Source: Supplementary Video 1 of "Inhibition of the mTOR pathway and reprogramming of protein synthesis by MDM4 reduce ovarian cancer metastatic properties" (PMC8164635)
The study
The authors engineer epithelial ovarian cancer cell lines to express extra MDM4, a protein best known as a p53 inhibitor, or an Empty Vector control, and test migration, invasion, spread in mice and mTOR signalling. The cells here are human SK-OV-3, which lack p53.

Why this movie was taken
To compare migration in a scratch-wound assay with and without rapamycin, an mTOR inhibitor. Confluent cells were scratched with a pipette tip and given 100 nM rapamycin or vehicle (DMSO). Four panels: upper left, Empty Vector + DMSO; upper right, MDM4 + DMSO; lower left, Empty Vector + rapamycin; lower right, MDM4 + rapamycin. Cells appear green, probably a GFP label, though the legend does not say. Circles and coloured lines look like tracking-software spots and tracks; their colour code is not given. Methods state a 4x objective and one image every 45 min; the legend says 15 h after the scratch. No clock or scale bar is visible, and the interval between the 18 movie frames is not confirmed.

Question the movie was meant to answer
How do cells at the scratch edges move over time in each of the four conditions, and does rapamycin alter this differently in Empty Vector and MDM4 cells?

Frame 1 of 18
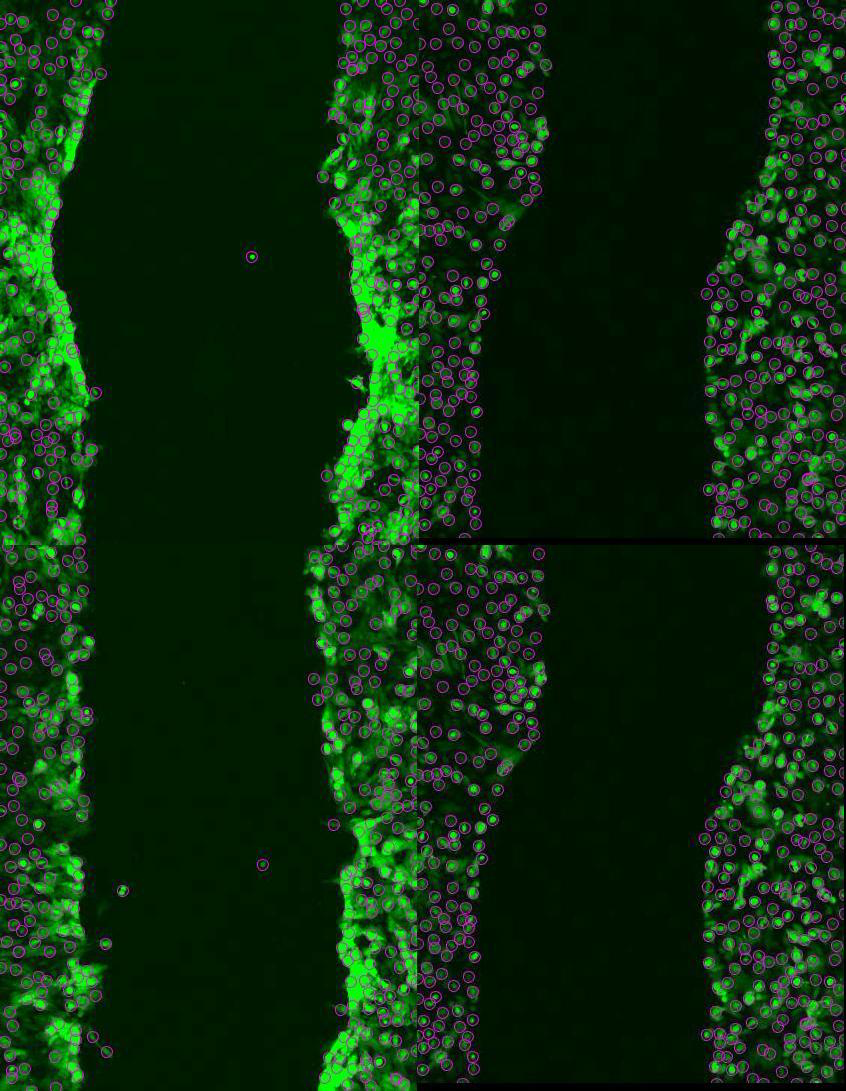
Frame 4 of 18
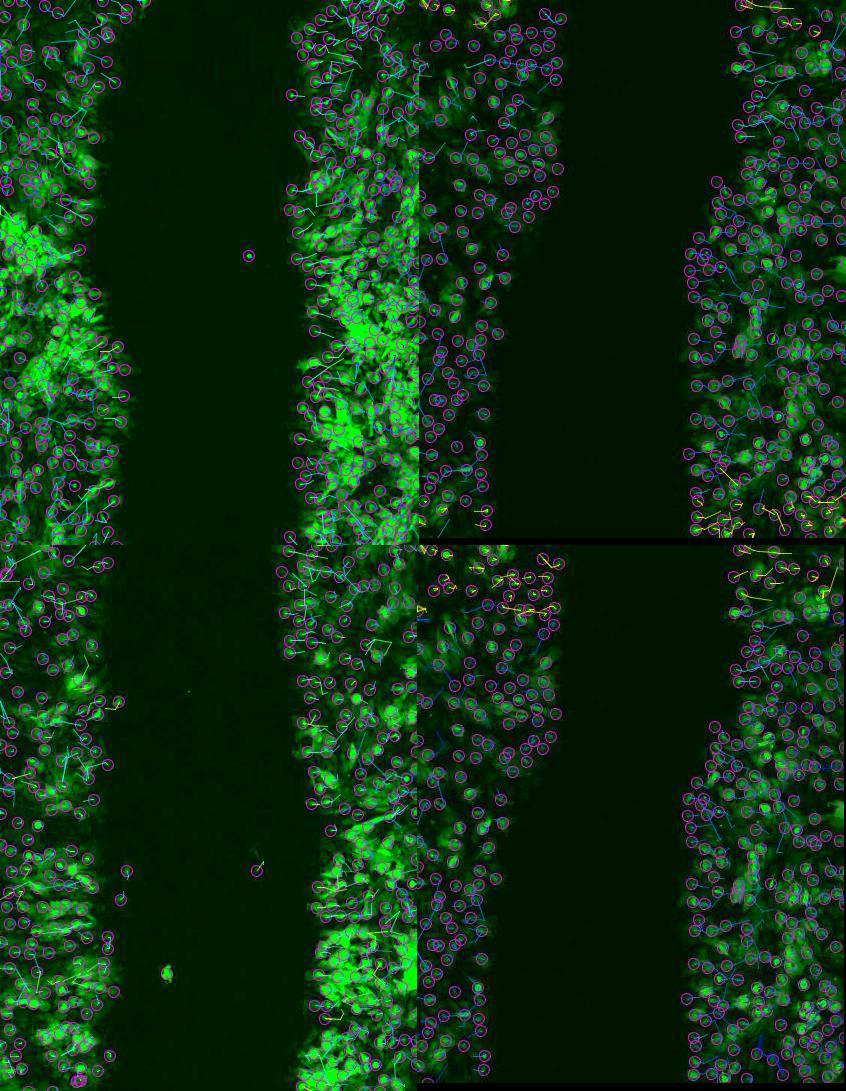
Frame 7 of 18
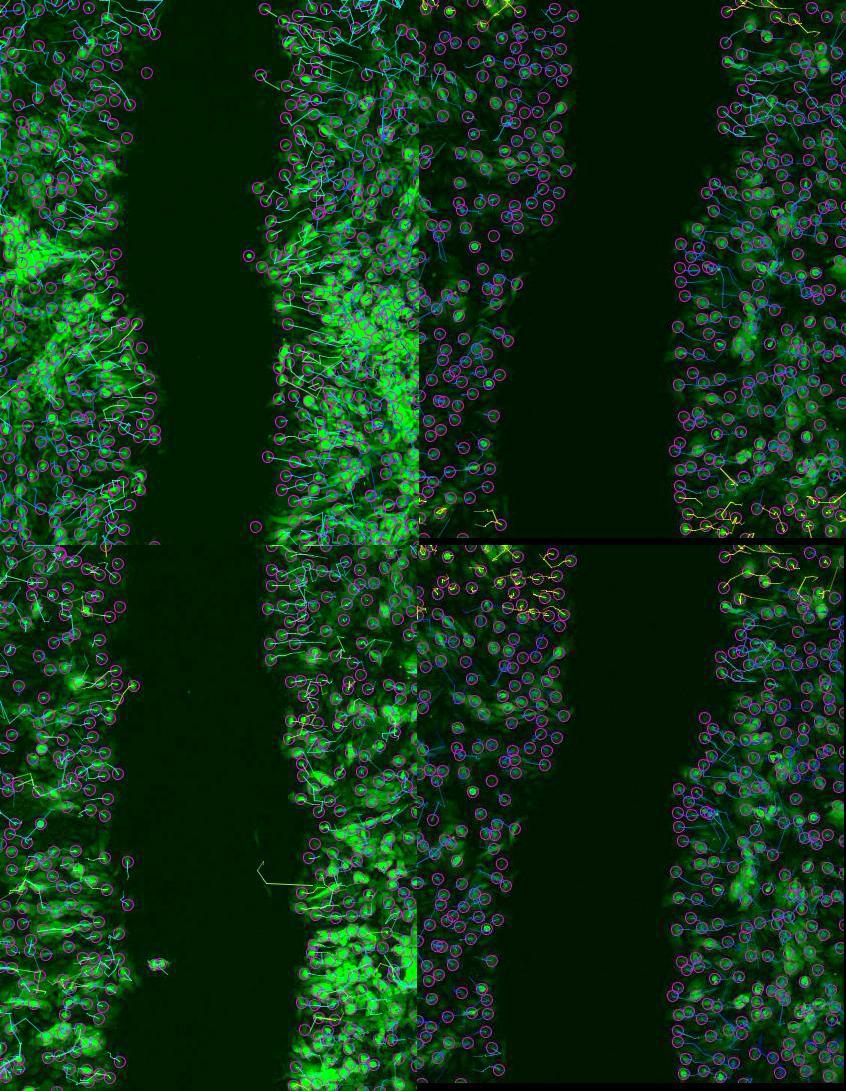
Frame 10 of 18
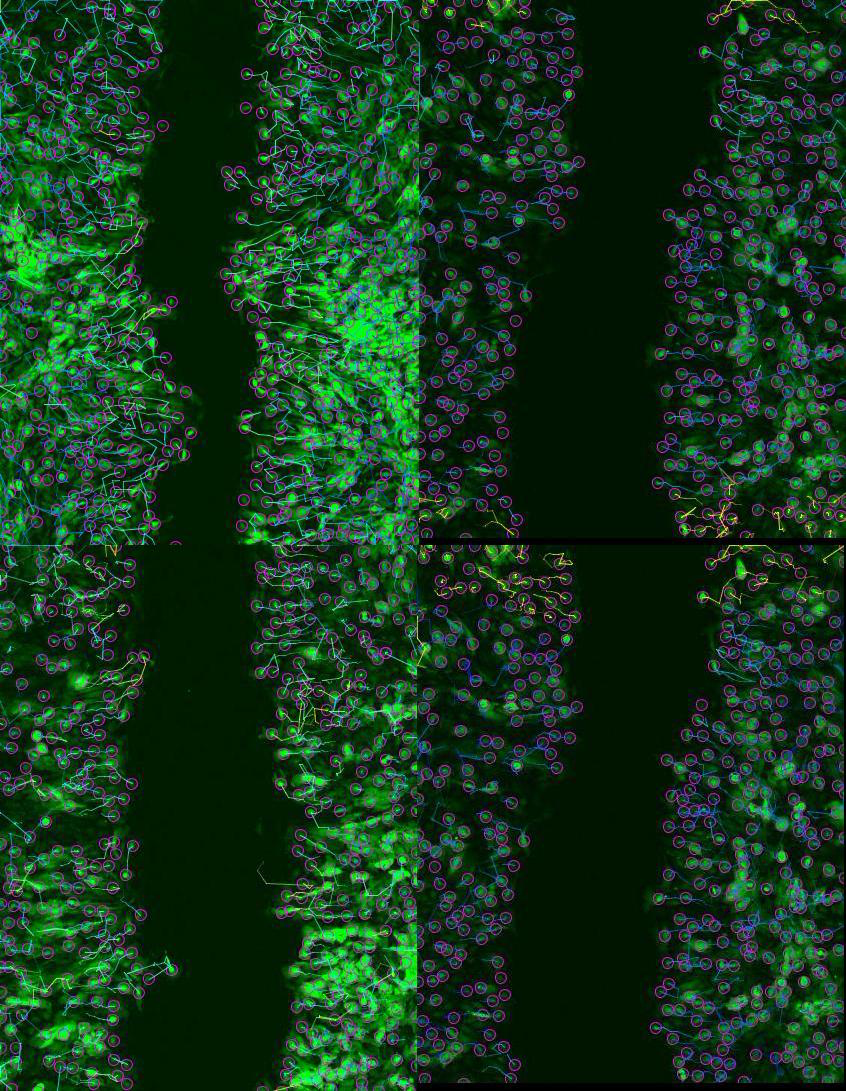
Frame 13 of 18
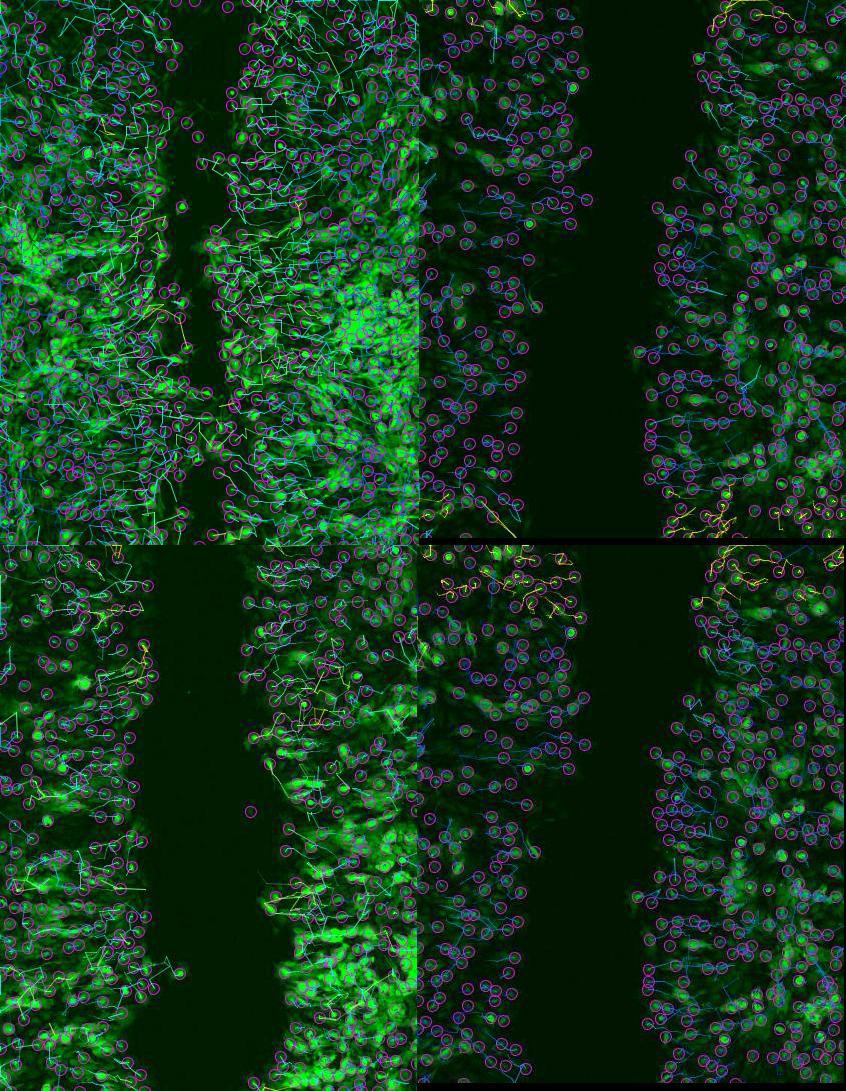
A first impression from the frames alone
Cell piles at the original edge stay nearly in place while the wound fills beyond them. Seen: a bright compact cluster sits at or just behind each margin in frame 1. A bright patch remains at almost the same place through frame 18, although the fronts travel far past it and meet. The patches loosen over time and cells beside them stretch toward the gap. Inference: the piles may act as slow reservoirs that shed cells forward while neighbours stream past, so the sheet does not slide as one body. This qualifies the earlier view that rear rows simply follow the leaders. Alternatively, different cells may pass through a patch that stays bright because cells overlap there.

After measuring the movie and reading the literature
Bright edge clumps lag, like other rear cells
In one scratched sheet of ovarian cancer cells, two bright clumps at the cut edge stay close to where they began while the gap closes, but cells equally far behind the edge also move little, so the clumps are not shown to be special.

What could not be tested comes first: no cell was followed into or out of a clump, so whether clumps feed the gap, or are merely places that other cells pass through, is open. The evidence is one panel of one movie.

Scratching this Empty Vector + DMSO sheet leaves a bright rim. Of 5 bright rim foci in frame 1, 2 remain near their place: left (35,258) to (40,251) by frame 17, right (381,342) to (356,324) by frame 18, while fronts on the same rows advance about 114 and 144 px. The right one shifts 25 px, mostly early. The other 3 fade, shift or merge, and the bright area shrinks from 5390 to 51 px on the left and 9904 to 2732 px on the right. By frame 18 only the right clump is brighter than nearly all ordinary starting points (2.14x; 5% reach 2.0x); the left, at 1.58x, is matched by 21%.

Forward speed falls from about 3.4 px/frame near the original edge to below 1 about 40 px back, on both sides. So the sheet does not slide as one body; that part of the reader's inference holds, with or without clumps. Clumps read 0.6-0.75 px/frame slower than depth-matched dim cells, and 3 of 15 and 2 of 15 ordinary windows are as slow. The depth-corrected brightness effect is borderline (-0.38, CI -0.73 to 0.005). Against any firm reading, the motion measurement is accurate for ordinary regions but reads about a third too low inside the clumps, so a real extra slowing is neither shown nor excluded. The left peak lagged its expectation of 16 px forward, and the right did not lag its 19 px.

One file of cells extends from the left clump in frames 6-16, which fits shedding, but rows without clumps also send streaks into the gap.

One clump in the Empty Vector + rapamycin panel also stays while fading. The MDM4 panels cannot act as two controls: they show one field in 18 of 18 frames, resembling the field labelled MDM4 + Rapa in Fig. S5b, while MDM4 DMSO there is another wound. The movie therefore cannot show a rapamycin effect in MDM4 cells.

The paper shows but does not discuss the bright rim (Fig. S5b). Rear lag and density-dependent slowing are published. I judge this partly real, probably ordinary, and of low interest.

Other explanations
1. Slow reservoir shedding cells while neighbours stream past (about 0.2). For: a file of cells extends from 1 clump (left) toward the gap, frames 6-16; bright areas shrink; left peak lags its depth-matched expectation. Against: right peak moved as expected; rows without clumps also show advancing streaks (kymographs); 5 of 30 ordinary windows are equally slow. Origin of the file was not tracked.
2. Different cells pass through a bright crowded place (about 0.1 as main cause; may coexist). Untested: spot circles are missing in saturated cores and PIV under-reads there, so low throughput is not established.
3. Higher GFP rather than more cells (about 0.05). Not excluded; bright patches also lie away from the edge.
4. Pure artefact (very unlikely). Drift is small early, and Fig. S5b without overlays shows the bright rim at T0 and bright patches on the right at 15 h. Clipping may flatter persistence.

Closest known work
PMC3167843 (opened, passages), nearest: epithelial sheets after scratch or enzymatic removal; velocity and straightness fall monotonically with distance from the edge. Same: rear cells lag, so the sheet does not move as one body. Differs: mouse mammary epithelium, no clumps. 
PMC5990758 (opened, passages): bulk velocity set by local density and near zero at high density. Same: crowded places are slow. Differs: averaged across the strip, no scratch-made piles. 
PMC10464081 (opened, passages): pipette scratches vary in width; no piled cells found. 
Search listing only: PMC9818602, PMC13127560. 
Left as new: only that individual scratch-edge clumps keep their place during closure, seen for 2 clumps in one field; no opened paper shows it, and the search was limited.

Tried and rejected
Re-detecting magenta spot circles to link single cells: false hits on tracks and misses in saturated cores. Counting MDM4 panels as two controls: same field. Comparing clumps with all other cells: depth dominates speed. Treating panel-wide PIV validation (imposed 5 px read as 5.0 px median, 66-85% within 1 px) as valid for clumps: it is not, PIV reads about one third low there. Using left-clump brightness at frame 18 as proof of persistence: 21% of ordinary starts reach it. PIV was limited to nine intervals because overlays grow. Micrometres and hours not relied on.

